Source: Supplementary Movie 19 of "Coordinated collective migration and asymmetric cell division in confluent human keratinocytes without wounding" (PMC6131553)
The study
The authors deprive sheets of HaCaT cells, a human epidermal keratinocyte line, of serum, give serum back, and study how the cells move and divide and how cell contents are shared between daughter cells.

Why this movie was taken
It is part of a comparison of cells with different lysosome content. HaCaT cells were serum-deprived for 2 days, given serum for 40 h, labelled with LysoTracker Green (LTG, a dye for acidic compartments such as lysosomes) and sorted by flow cytometry into two populations. Single cells were then plated sparsely and filmed. Left panel: a cell from the LTG (High) population; right panel: one from the LTG (Low) population. The image is greyscale transmitted light with a shaded-relief look (probably DIC); no fluorescence is shown, so the LTG signal itself is not visible. The printed clock runs from 0 to 1760 min over 111 frames, about 16 min per frame. No scale bar is visible.

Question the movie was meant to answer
How does a single cell from each population, and any progeny, behave over about 29 h after plating, and do the two differ?

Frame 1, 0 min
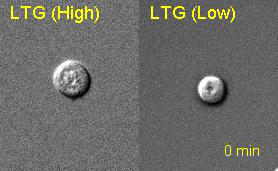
Each panel holds one HaCaT keratinocyte that has lost its sheet and must rebuild its adhesion alone. In an epidermal sheet these cells are held by cadherin junctions to neighbours and by integrins to matrix, and serum growth factors drive migration and division. Lysosomes, the acidic compartments that LysoTracker accumulates in, degrade cargo and help control mTORC1 growth signalling. They are handed out to daughters at division, and an uneven share could give sisters different fates. Sorting cells by lysosome load after serum return asks whether that load goes with different spreading, motility or proliferation.

Both cells are still rounded, with smooth outlines and no lamellipodia, as expected of cells just detached and sorted: cortical actomyosin tension pulls them into spheres until integrin adhesions form. Rounding here therefore need not mean mitosis. The LTG (High) cell is wider, roughly 1.3-fold if both panels share a scale, and its interior is coarsely granular, which would fit abundant vesicles, though lysosomes cannot be identified without the dye signal. The LTG (Low) cell is smaller and smoother, with a central dimple. Total dye uptake probably rises with cell volume, so the sort may have separated cells partly by size or cell-cycle stage. With one cell each, any difference will be only illustrative.

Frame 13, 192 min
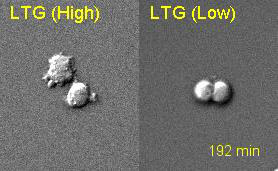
Both keratinocytes have split in two within the same 32 min, between 160 and 192 min, without ever spreading, so part of the rounding I attributed to detachment was probably mitotic. The LTG (Low) cell was already elongating at 176 min, as in anaphase, while the LTG (High) cell was still round. The High cell's coarse interior had turned uniformly fine-grained by 128 min, which would fit nuclear breakdown at mitotic entry. The Low cell's hollows behaved differently: they enlarged and multiplied up to 96 min, blurred as focus softened, and small pits remain in one daughter at 192 min. They are therefore more likely vacuoles or surface pits than nuclear structures.

The pairs differ afterwards. The High daughters sit nearly apart, with ragged, bleb-like or short protrusive edges, and one looks somewhat larger. Their cortex is probably relaxing after cytokinesis as adhesion begins, but blebs could also signal damage or early apoptosis; later spreading would decide. The Low daughters remain smooth, near-equal spheres pressed together across the cleavage plane, perhaps caught just after furrowing.

Dividing together weakens my idea that cell-cycle stage explains this pair's size difference. Serum return may have partly synchronised them, or such cells were chosen.

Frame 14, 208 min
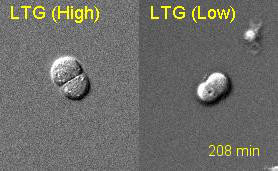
The LTG (High) daughters have calmed their cortex and joined into a compact doublet within 16 min. The blebs or short protrusions of 192 min are gone, both outlines are smooth, and the sisters meet along a straight, broad boundary. So rapid a recovery argues against the early apoptosis I raised and fits the blebbing of late cytokinesis, when polar cortex yields to pressure from the contracting furrow and is then re-sealed by actomyosin. Their near-separation was also temporary. Cadherin adhesion, known to flatten contacts between epithelial cells, probably pulled them back together. One sister still looks somewhat larger, so the division may have been modestly unequal, though tilt could contribute.

The LTG (Low) pair has also compacted: it has turned, its cleft has shallowed to a notch, and the lobes now look unequal. Adhesion or overlap could explain this, but furrow regression cannot be excluded until two cells are clearly resolved again. Neither pair has spread.

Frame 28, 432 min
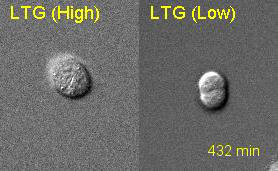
The two pairs now differ in adhesion. The LTG (High) sisters are starting to flatten: by 224 to 240 min their relief had dropped and the notches between them had filled to make one oval. A soft, low margin then widened around the sister on one side, probably an early lamella in which integrin adhesions and actin assembly overcome cortical tension. This further weakens the apoptosis idea. Their straight boundary persisted to 400 min and is harder to trace at 432 min, more likely through overlap or tilting of the contact than fusion.

The LTG (Low) sisters stay rounded and steep-edged, but a boundary between two similar lobes is clear from 288 min, making the furrow regression I raised unlikely. This pair turns without pause while staying on one spot. From 208 to 352 min its axis shifts by nearly the same amount every 16 min, about 55° clockwise or, because the lobes look alike, equally well about 125° counterclockwise; afterwards the shift is 65 to 90° clockwise or 90 to 115° counterclockwise. So regular a rotation suggests active drive, as known in cohesive epithelial pairs, more than passive rolling. Its direction cannot be told without a landmark.

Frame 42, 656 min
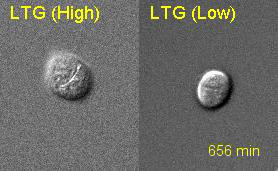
The LTG (Low) sisters keep turning as one unspread pair, and their waist fills as expected if cadherin adhesion widens the contact while lowering cortical tension along it. A boundary remains traceable in most frames, so fusion is not indicated. The axis now shifts by close to a right angle every 16 min, so the pair seems to flip between two orientations. That shift drifts smoothly, from about 70 to 85° clockwise before 512 min to 77 to 84° counterclockwise by 656 min. Between similar lobes the two readings merge at 90°. One sustained rotation with a gradually changing pace explains this better than repeated reversal; it could be slowing counterclockwise or quickening clockwise. The pair also enlarges by roughly a fifth in outline while staying steep-edged, probably through interphase growth.

The LTG (High) pair stays flatter and its outline widens only slowly, by about a tenth, so spreading has become gradual. Its sister contact reappears at 448 min, turned from its earlier line, fades under a rough surface between about 544 and 624 min, and is sharp at 656 min, confirming separate cells. The contact now bows away from the lamella-bearing sister, perhaps through unequal tension or one cell overlapping the other. Neither pair has divided again.

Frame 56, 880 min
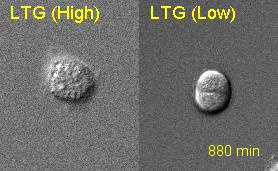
The LTG (Low) sisters remain a cohesive, unspread doublet that keeps turning on one spot. In every 16 min interval the axis moves, without pause, by about 70 to 80° counterclockwise before 784 min and mostly 50 to 65° afterwards. The only other reading, clockwise steps of 100 to 130°, cannot be excluded because the lobes look alike, but faint differences between the sisters lean toward counterclockwise. If so, the rotation is slowing, from a turn in about 1.3 h to one in about 1.7 h. Steady, one-way turning makes active drive by cortical actomyosin coupled across the contact more plausible than passive rolling. The sharp boundary and longer outline show that the rounding at 656 min, which I linked to a widening contact, was probably partly tilt. The pair's outline keeps enlarging.

The LTG (High) pair stays anchored, with a faint, low margin on its lamella side, and its body widens by roughly a sixth. Its sister contact is still sharp at 704 min but is lost by 736 min under coarse granules or surface folds, which are roughest at 880 min; a lobe edge shows again briefly near 832 min. Sister overlap plus vesicles or ruffling could explain this; stress-related blebbing, or less likely fusion, cannot be excluded. Neither pair visibly divides.

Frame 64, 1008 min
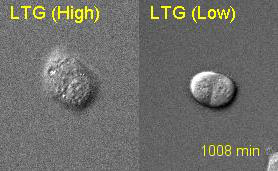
The LTG (Low) sisters continue their rotation as a cohesive pair. Every 16 min step from 880 to 1008 min reads as 37 to 73° counterclockwise, about 55° on average, adding up to roughly 1.2 turns in 128 min, although similar lobes still leave larger clockwise steps possible. The pace matches that before 880 min, so the slowing has eased. Such persistence favours active rotation over passive rolling. In other epithelial doublets, asymmetric cortical myosin at a curved contact can drive this turning; here the contact looks bent at 896 and 992 min, so that mechanism is possible. The pair remains unspread.

The LTG (High) sisters briefly show a sharp, curved contact at 896 min and are again distinguishable at 1008 min, making the fusion I raised unlikely. The body lengthens toward the lamella: one sister lies low with a widened soft margin, while the other stays domed, perhaps partly overlapping it. Surface roughness has eased, weakening the stress reading. Neither pair divides.

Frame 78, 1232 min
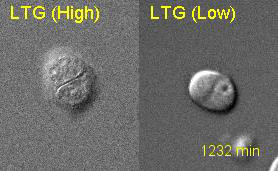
The LTG (Low) sisters keep rotating as a cohesive, unspread pair, and one sister now carries a landmark that settles the direction: a small round hollow, visible from 1120 min and clearest from 1200 min. If it is one structure, it passes from lower right to top by 1152 min, to lower left by 1200 min and back to the right by 1232 min, a counterclockwise turn in just under two hours at about 50 to 55° per 16 min. Because the axis steps changed smoothly before this, the pair has most likely turned counterclockwise ever since its first division, slowing from a turn in roughly 0.8 h as the sisters grew. In T84 colonies, too, angular speed falls as a cluster enlarges (PMC9943890). Such steadiness further favours actomyosin-driven rotation over passive rolling. The hollow could be a vacuole or a prominent nucleolus.

The LTG (High) sisters stay anchored by their low, one-sided lamella. Their contact, lost under coarse texture at 1088 min, returns by 1120 min and persists, confirming two cells. It bows toward the lamella-bearing sister at 1152 min, opposite to 656 min, then becomes gently S-shaped, suggesting a shifting balance of tension or overlap. Neither pair divides.

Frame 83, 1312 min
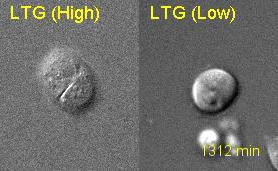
The LTG (Low) sisters rotate persistently as one cohesive body, and their landmark can now be followed without gaps. The small hollow stays in the same sister and moves from that pair's right side over the top at 1248 min, to the left at 1280 min and to the bottom at 1312 min. That is about two-thirds of a counterclockwise turn in 80 min, or 35 to 60° per step, so a full turn takes about two hours. The contact turns with the hollow, so the sisters move almost as a rigid pair, as active cortical actomyosin pulling across their junction could produce. The outline is nearly round and the contact unclear at 1312 min, probably from tilt again.

The LTG (High) pair remains anchored. Its contact swings only about 20° in the same sense and straightens, while the lamella-bearing sister's low margin widens modestly. Probably its matrix adhesions resist the turning that the unspread pair allows. Neither pair divides.

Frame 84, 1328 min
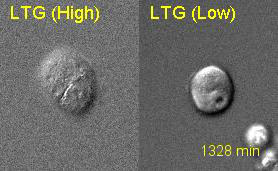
The LTG (Low) sisters keep rotating as one cohesive, unspread body. The hollow advances from the bottom toward the lower right, about 50° further counterclockwise in 16 min, so the two-hour pace holds. It now has a sharper rim, which fits a vacuole slightly better than a nucleolus, although a change in focus or tilt could do the same. The pair is longer again and a short, curved stretch of contact reappears beside the hollow, supporting tilt as the cause of its roundness at 1312 min.

Rounded bodies nearby, probably loose dead cells or debris, shift by roughly a pair's diameter or more while the sisters stay almost in place. The pair is therefore probably held weakly to the substrate, and its unchanged pace favours active cortical actomyosin over passive drift.

The LTG (High) pair stays anchored and its lamella gains no ground. Its straight contact bends toward the lamella-bearing sister and fades at one end, so tension or overlap between them is still shifting. Neither pair divides.

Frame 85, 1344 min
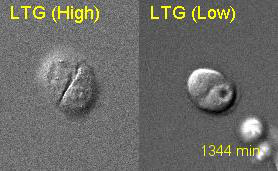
The LTG (Low) sisters keep turning as one cohesive, unspread body: the hollow moves from the lower right almost to the right side, roughly 40 to 45° counterclockwise in 16 min, close to the two-hour pace. Their contact can now be traced across most of the pair, and it bends into a shallow S between two clear lobes. In other epithelial doublets, a yin-yang-shaped contact accompanies rotation driven by asymmetric cortical myosin, so this shape supports that mechanism, though tilt could also bend the line. The hollow has gained a broad raised collar, which favours a vacuole or surface pit over a nucleolus, unless focus has shifted.

The LTG (High) sisters, still anchored, straighten and sharpen their contact along its full length, with a small notch at one end. Tension across it has probably evened out, or their overlap has decreased; the groove could also mean slight loosening, but they remain joined. The lamella-bearing sister stays low without clear new spreading. Neither pair divides.

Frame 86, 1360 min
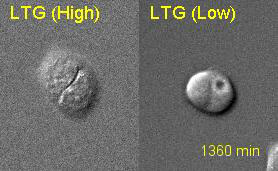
The LTG (Low) sisters keep rotating at an unchanged pace: the hollow moves from the right side to the upper right and the contact swings from oblique to nearly upright, each about 45° counterclockwise in 16 min. Hollow and contact turn together, so the junction still couples the sisters almost rigidly. The nearby loose bodies have drifted off while the pair holds its place, again favouring active cortical actomyosin over flow. The S-shaped contact has softened into a nearly straight line and the outline is rounder, probably through tilt. The hollow's raised collar has also flattened, so that relief was partly focus or tilt and favours a vacuole less than I suggested.

The LTG (High) sisters' straight contact has become S-shaped and their end notch has closed, so the loosening I raised is unlikely. Because this anchored pair shows no comparable turning, an S-shaped contact alone is weak evidence for the rotation mechanism. Its lamella shows no clear advance. Neither pair divides.

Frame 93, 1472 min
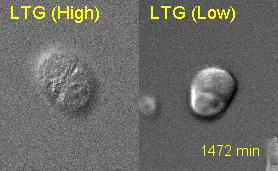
The LTG (Low) sisters keep rotating counterclockwise as one unspread body, but more slowly than the two-hour pace I reported. The hollow stays in the same sister and travels from the upper right over the top and left side to the bottom, roughly 250° in 112 min, or nearer 2.7 h per turn. Its steps vary from about 25 to 45° per 16 min, and the contact turns with it, so the junction still couples the sisters. Fluctuating cortical myosin force or increasing substrate drag could explain the slowing, although tilt adds error. By 1472 min the contact arches into the hollow-free sister, suggesting unequal cortical tension or overlap, while the hollow is fainter, perhaps through depth.

The LTG (High) pair stays anchored, with only modest lamellar widening. Its contact is straight from 1392 to 1456 min, then breaks into coarse folds, as in earlier transient episodes. Rounded contours in the domed sister could mark its nucleus or overlap. Neither pair divides.

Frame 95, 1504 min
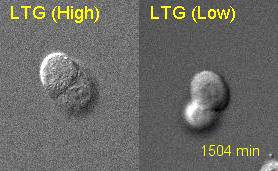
One sister in each pair has abruptly rounded up, possibly entering a second mitosis. In the LTG (Low) pair, the probable hollow-bearing sister becomes a smooth, steep-sided sphere by 1488 min, its hollow no longer visible, and a deep cleft replaces the flush contact. By 1504 min it is the smaller lobe of a snowman-shaped doublet. The steady rotation can no longer be followed.

The LTG (High) change comes between 1488 and 1504 min: the lamella-bearing sister loses its soft, low margin and gains a sharp, round edge, while its partner stays low and granular. The sisters remain joined in both pairs.

Mitotic rounding, in which adhesions loosen and cortical tension and pressure rise, fits both the speed and the roughly 22 h since the first division. Apoptotic shrinkage, especially of the small Low lobe, or a shared disturbance could look similar, and focus may exaggerate the High edge. A cleavage furrow would decide; none is visible within either rounded sister.

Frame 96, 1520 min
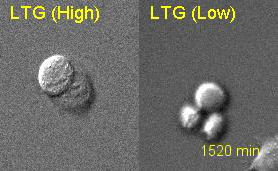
The smaller, rounded LTG (Low) sister has apparently divided, turning the pair into three cells. Where it lay at 1504 min there are now two small bodies of similar size, elongated side by side across a dark gap. This supports the mitotic reading and makes simple apoptotic shrinkage less likely. Their slightly ragged outlines recall the LTG (High) daughters at 192 min and would fit late-cytokinesis blebbing. Furrowing fell between frames, however, so apoptotic fragmentation needs later cohesion and survival to exclude it. The other Low sister has itself contracted into a smaller, steep-edged sphere, probably also entering mitosis, as expected if sisters born together keep similar cell-cycle timing.

The LTG (High) lamella-bearing sister is rounder still, its edge now sharp even against its low, granular partner. That favours real rounding over the focus effect I raised, but coarse folds cross it and no clear cleavage furrow is visible, so its mitosis remains unproven.

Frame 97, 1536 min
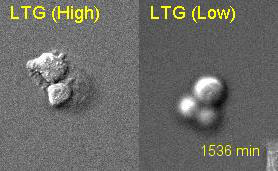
The rounded, lamella-bearing LTG (High) sister has apparently divided. In 16 min its single sphere has become two bodies meeting at a narrow constriction, which supports the mitotic reading I left unproven. Blebs crowd the larger daughter, mostly on the side away from the constriction, as expected when weak polar cortex yields to pressure during furrowing; the smaller one is angular. The first High division also looked modestly unequal and blebbed, then calmed within 16 min. Blebbing this heavy could still be apoptotic fragmentation, so later smoothing should decide. The undivided High sister remains low and faint beside them.

The two new LTG (Low) cells have smoothed into small spheres and drawn closer to each other and to their larger neighbour. This rapid recovery favours cytokinesis over apoptotic fragmentation, with cadherins probably re-forming contacts. One looks dim and blurred, probably from a different depth. The larger Low cell stays round without a furrow, so its own mitosis remains unproven.

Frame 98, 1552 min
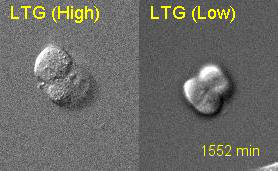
The new LTG (High) daughters have calmed and rejoined within one frame. The crowded blebs on the larger daughter are gone except for a small remnant beside the cleft. It is now a smooth oval, while its smaller partner has flattened and merges visually with the low, undivided sister. This repeats the recovery of the first division, so the apoptotic fragmentation I raised is now unlikely: actomyosin has probably re-sealed the polar cortex, and cadherin adhesion is broadening the contacts.

The LTG (Low) cells have compacted from separate spheres into one flush, lobed cluster. The two small cells have broadened and pressed together, which fits relaxation after cytokinesis and further favours a true division; their tiny size at 1536 min was probably partly focus. The larger cell is no longer a simple sphere: its side of the cluster extends into two lobes, with oblique grooves and notches across the group. It may have divided, giving four cells, but adhesion could also have reshaped it, so its boundaries must resolve before that is counted.

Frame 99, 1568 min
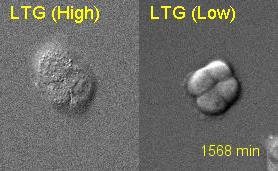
The second LTG (Low) sister has probably divided too, giving a compact cluster of four cells. One long groove now separates two pairs of lobes. A clear cleft splits one pair, while only a shallow notch and crease divide the other, so the fourth cell is likely but less certain. The smooth, rounded outlines and filled notches fit cortical relaxation after cytokinesis, with cadherins probably widening the contacts. The cluster remains steep-edged and unspread.

The larger new LTG (High) daughter has flattened within 16 min: its sharp, domed edge is replaced by a granular body with a soft, low margin, and the bleb remnant is no longer obvious. This takes about 32 min from the divided, blebbing stage, much as after the first division, when relief began to fall and a soft margin appeared by 224 to 240 min. The drop is deeper this time. Adhesions or retraction fibres left from before mitosis, as known in other adherent cells, could help, but none are resolved. Its edge with the other cells is now hard to trace, though a short cleft still marks a contact among them, probably between the smaller daughter and the undivided sister.

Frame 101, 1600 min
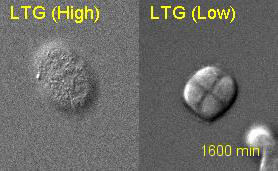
The LTG (Low) family is now clearly four cells, confirming that the second sister divided too. By 1584 min the shallow crease I was unsure of has become a full contact, and at 1600 min two grooves cross near the centre, separating four lobes of broadly similar size. The outer notches fill in as the outline becomes a smooth, rounded square, as expected if cadherin adhesion widens the new contacts while cortical actomyosin rounds the free surface. The cluster remains steep-edged and unspread. It also changes orientation, so turning has probably resumed, but four similar lobes leave the direction ambiguous.

The LTG (High) group stays low and anchored, with its soft margin retained on the re-spread daughter's side. Coarse granules or folds cover the body, but faint lines at 1584 min outline about three fields, and the short contact, probably between the smaller daughter and the undivided sister, is still faintly traceable at 1600 min. That supports the inferred three cells and argues against fusion, although their full borders do not resolve. The undivided sister shows no rounding, so the High sisters' cell-cycle timing appears less closely matched.

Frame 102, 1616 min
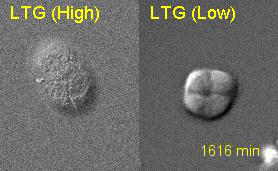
The LTG (Low) family turns as one body: its four-way cross of contacts swings from oblique to nearly upright, while the cluster stays in place. With four similar lobes and no hollow to follow, the swing could be about 36° counterclockwise or 54° clockwise in 16 min. The counterclockwise reading equals the pair's last pace before mitosis, so the second divisions probably left the driving cortical actomyosin and junctional coupling working, though passive rolling is possible in a cluster without visible lamellae. The contacts look softer and the lower one slants; tilt or cells shifting against each other could explain this. The outline stays smooth, as continued cohesion predicts.

The LTG (High) group remains low and anchored, its soft margin little changed. Coarse folds persist, and the short contact beside the undivided, domed sister is still visible, so at least those neighbours remain distinct although all borders cannot be traced. A small refractile remnant clings to its flank, perhaps a bleb or midbody remnant. No cell visibly divides.

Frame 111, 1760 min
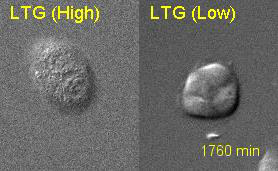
The LTG (Low) family ends as a cohesive, unspread cluster that never visibly stops turning. From 1616 to 1760 min its cross of contacts advances about 30° every 16 min, mostly 20 to 40°, if read counterclockwise, or a turn in roughly three hours. Fourfold symmetry also allows steps of about 60° clockwise, but the counterclockwise reading continues the direction and slowing pace of the earlier pair. Persistent cortical actomyosin coupled across the junctions therefore probably still drives it, with size or substrate drag setting the pace. By 1760 min the contacts soften and the upper one is lost, leaving three visible lobes. Tilt, overlap or cadherin-driven compaction is likelier than fusion.

The LTG (High) group stays low and anchored, its margin barely advancing. A short contact beside the domed, undivided sister is visible again at 1744 and 1760 min, supporting three cells, though not every border can be followed.

Both founders were proliferative, their first divisions nearly synchronous and their second close. The clearest contrast is adhesion: High flattened, whereas Low stayed rounded and rotated. With one family each, lysosome load cannot be assigned as the cause.

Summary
HaCaT keratinocytes balance cortical tension, which rounds them, against integrin adhesion, which flattens them, and cadherin adhesion, which joins sisters. Both founders were round at 0 min and divided between 160 and 192 min. The LTG (High) daughters blebbed, re-sealed by 208 min and flattened from about 224 to 240 min behind a one-sided, low margin. The LTG (Low) daughters stayed cohesive and without lamellae and rotated on one spot until they rounded for mitosis at about 1488 min. Their axis step changed smoothly and a hollow showed counterclockwise turning from 1120 min, so one continuous counterclockwise rotation, slowing from a turn in about 0.8 h to one in about 2.6 h, is the simplest reading. Their outline meanwhile grew about 2.4-fold. Cortical actomyosin coupled across their junction probably drove the rotation.

Second divisions followed about 22 h after the first. One Low sister rounded by 1488 min and divided by 1520 min; the other divided by about 1568 min, and four cells were clear at 1600 min. One High sister rounded by 1504 min, divided amid blebbing by 1536 min and re-spread by 1568 min; its partner did not visibly divide. The Low cluster then turned at about 30° per 16 min, while the High group stayed anchored.

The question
The movie answers partly. It shows clearly how these two cells and their progeny behaved, but not whether the populations differ. Both founders were proliferative, dividing by 192 min and again between about 1504 and 1568 min. High ended as probably three cells, with only some contacts traceable at 1760 min; Low reached four, clearest at 1600 min. The High family flattened and stayed anchored, whereas the Low family stayed rounded and rotated (288, 880, 1344 and 1696 min). Neither dispersed or travelled far. In the same study's Supplementary Movie 20, many High cells merged into larger sheets than Low cells over about 20 h, which fits an adhesion or motility contrast. Here, with one family each, three versus four cells may be chance or timing, and unseen LTG, differing initial size and possibly different local adhesion prevent attributing any contrast to lysosome load.

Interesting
First, the Low pair rotated for about 21 h, apparently in one direction, slowing as it grew. This could mean asymmetric cortical myosin acting across the junction against rising drag; in T84 colonies, angular speed also falls with cluster size (PMC9943890). I am confident of the rotation and of its direction once the hollow appears, less of the direction before about 656 min, when 16 min sampling is too coarse for two similar lobes, and moderately of active drive. Film every 2 min with one sister labelled, image myosin and E-cadherin in 3D, then apply blebbistatin or block E-cadherin.

Second, the Low family divided twice without visibly spreading, and one sister rounded for mitosis at about its founder's size, so spreading may not be required for growth and cycling in this immortalised line. I am confident about the shape but unsure how much matrix contact existed. Image paxillin at the cell base and compare non-adhesive with collagen-coated surfaces, tracking a FUCCI cell-cycle reporter.

Third, one High sister divided while its partner had not by 1760 min, whereas the Low sisters divided within about an hour. Unequal inheritance at the somewhat unequal first High division could delay one sister. The study's Supplementary Movie 18 labels one division with a 71 to 29% split of signal, and human neural stem cells inherit lysosomes unequally (PMC8836802). This is speculative, since recording may have stopped too early. Track dye-labelled lysosomes, volume and FUCCI through many sister pairs, for longer.

